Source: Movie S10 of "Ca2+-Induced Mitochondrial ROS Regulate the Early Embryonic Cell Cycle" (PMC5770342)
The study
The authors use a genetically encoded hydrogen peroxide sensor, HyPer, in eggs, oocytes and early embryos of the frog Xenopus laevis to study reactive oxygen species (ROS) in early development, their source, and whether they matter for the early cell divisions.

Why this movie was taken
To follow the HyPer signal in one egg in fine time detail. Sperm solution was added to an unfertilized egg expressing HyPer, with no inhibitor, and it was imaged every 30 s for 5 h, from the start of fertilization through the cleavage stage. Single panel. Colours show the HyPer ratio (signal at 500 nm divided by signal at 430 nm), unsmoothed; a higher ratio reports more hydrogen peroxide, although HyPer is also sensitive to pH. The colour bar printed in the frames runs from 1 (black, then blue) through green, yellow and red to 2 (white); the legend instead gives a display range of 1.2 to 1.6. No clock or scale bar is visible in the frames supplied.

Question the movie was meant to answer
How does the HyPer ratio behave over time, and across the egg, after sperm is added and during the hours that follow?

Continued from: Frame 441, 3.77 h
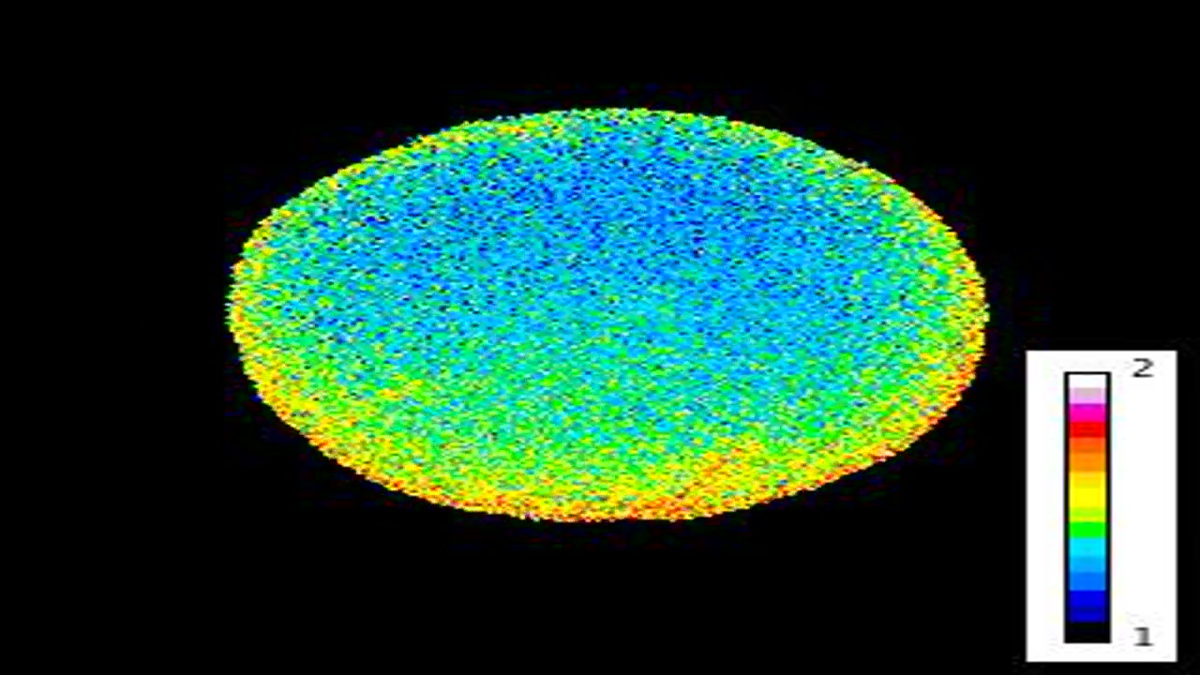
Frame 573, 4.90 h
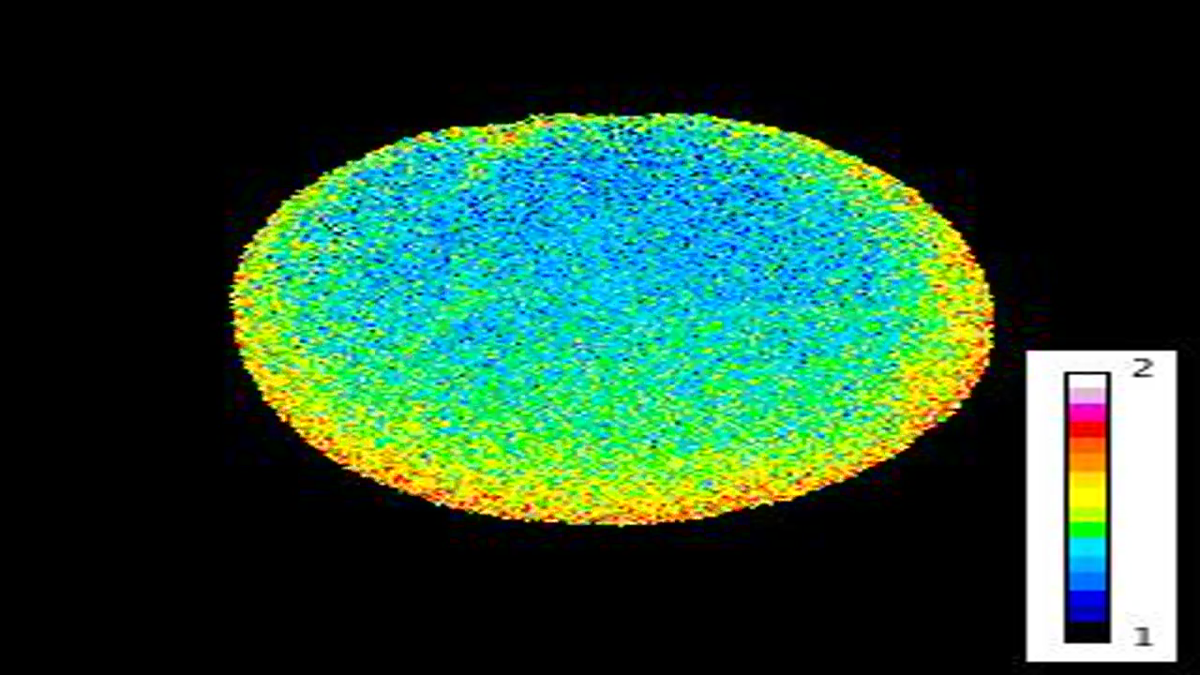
The embryo passes through two more HyPer cycles at about half-hour pace and is still cycling nearly five hours in. Central cytoplasm falls to about 1.27 near 3.95 h, peaks at 1.37 near 4.23 h, falls to about 1.30 near 4.52 h, recovers to about 1.38 by 4.77 h, then slips again. There is no clear damping, which fits a cell-cycle clock still driving peroxide production and removal. The latest trough and peak are the highest so far, so the slow upward drift continues. pH cycling remains a possible contributor.

A notch opens at one margin near 4.05 h, and a furrow advances from both margins to cross the embryo by about 4.4 h. Near the trough, the ratio steps across part of it, from about 1.31 on the near side to about 1.24 on the far side, with the furrow itself near 1.35. A smooth optical slope would not break there, so cell boundaries probably separate slightly distinct redox states. The near margin is rising by 4.57 h, while the far territory recovers mainly after 4.6 h, so blastomere differences now look likelier, though a mitotic wave could set their timing.

That furrow fades as the ratio rises, and another notch forms on the far margin. So few visible boundaries this late probably means large, yolky vegetal blastomeres are in view, or the ratio hides many borders.

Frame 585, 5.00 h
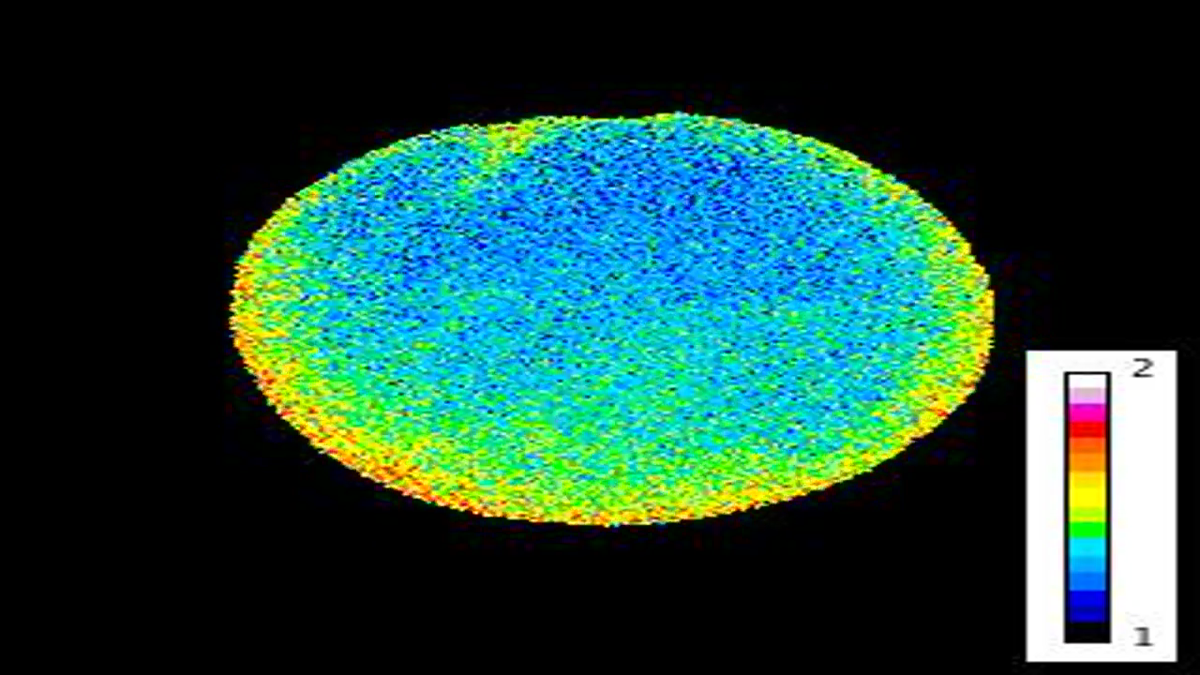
The embryo is in the falling phase of another HyPer cycle as the record ends, with peroxide removal probably outpacing production again. Over six minutes the central cytoplasm drops gradually from about 1.36 to about 1.32, and the far territory from about 1.30 to 1.27. This comes roughly half an hour after the last trough, as the rhythm predicts, though the next low point is not captured.

As the ratio falls, a fairly abrupt step of about 0.05 reappears across part of the mid-embryo by 4.98 h, with the far side lower. Its return at this phase supports blastomeres in distinct redox states, probably cycling slightly out of step. The higher-ratio notch on the far margin persists and extends a little inward, consistent with a furrow, though new membrane could bias it.

Overall, the egg shows a rise after sperm addition, a decline, then repeated cycles of about 32 minutes, close to the cleavage pace, on a slowly rising baseline. Cell-cycle control of mitochondrial peroxide is a good candidate, but neither the source nor the pH contribution is tested here.

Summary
A *Xenopus* egg balances peroxide production against removal, and HyPer reports that balance together with any pH effect. This egg starts at the floor of the ratio scale. From about 0.12 h it shifts upward across the whole cell, steeply until about 0.26 h, then more slowly, levelling off near 0.5 h with its central cytoplasm near 1.31 and its highest margin near 1.7. It then declines to a central trough of about 1.20 near 1.34 h, undoing roughly a third of the rise.

A pulse peaks near 1.58 h during first cleavage; the centre turns upward just before the first visible notch at about 1.40 h, although an earlier furrow on a hidden side cannot be excluded. During later cleavages the ratio cycles about every 32 minutes, by roughly 0.07–0.1 in the centre, without clear damping by 5.00 h. The baseline drifts up: central troughs rise from about 1.20 to 1.30 and peaks from about 1.27–1.31 to 1.38. Fertilization calcium probably triggers the first rise, and the cell-cycle clock, perhaps Cdk1, probably drives the cycles through mitochondrial peroxide output or removal. None of these was measured.

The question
The movie answers the time course clearly for this one egg: a rise, a decline, then repeated cycles at about the cleavage pace. The 0.00, 0.38 and 1.35 h frames show the first two phases. Central peaks near 1.58, 2.12, 2.66, 3.18, 3.70, 4.23 and 4.77 h show the cycles, and the kymograph shows the later ones at one margin. A companion movie of another embryo also shows regular cycles with one region lagging.

It answers the spatial part only partly. The change involves the whole cell, but margins read higher than the interior, and regions cycle out of step after division. Edge optics could explain some of the margin's excess. Without a pH control, an inhibitor or an unfertilized egg, the movie cannot prove that peroxide, or sperm entry itself, causes these changes.

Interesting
1. Regions cycle out of phase: one margin leads the centre by about 6 minutes in successive cycles and the opposite interior by 7 to 8, and a step of about 0.06 appears at a furrow near 4.45 h. Blastomeres may hold separate redox states, timed by a mitotic wave or by their own clocks. The lag looks short for a single wave at the 60 µm per minute seen in egg extract (PMC11237086). I am fairly sure of the lag, less of its cause. Imaging HyPer with membrane and Cdk1 reporters would test this.

2. The highest margin shifts around the egg between 0.38 and 1.35 h. Cortical rotation is under way by about 60 minutes (PMC9515810) and overlaps this, but whole-egg rotation, which the companion fertilization movie shows, or a local redox change could explain it too. My confidence in any cause is low. Embedding the egg, tracking pigment and blocking microtubules could separate them.

3. Furrow notches and a division-plane line read higher, even as the cytoplasm falls after first cleavage. Local peroxide could act on the contractile ring or new membrane, but thinner, less pigmented surface could bias the ratio. My confidence is low to moderate. A peroxide-insensitive HyPer mutant (such as SypHer) would test pH and optical effects, and local catalase could test function.

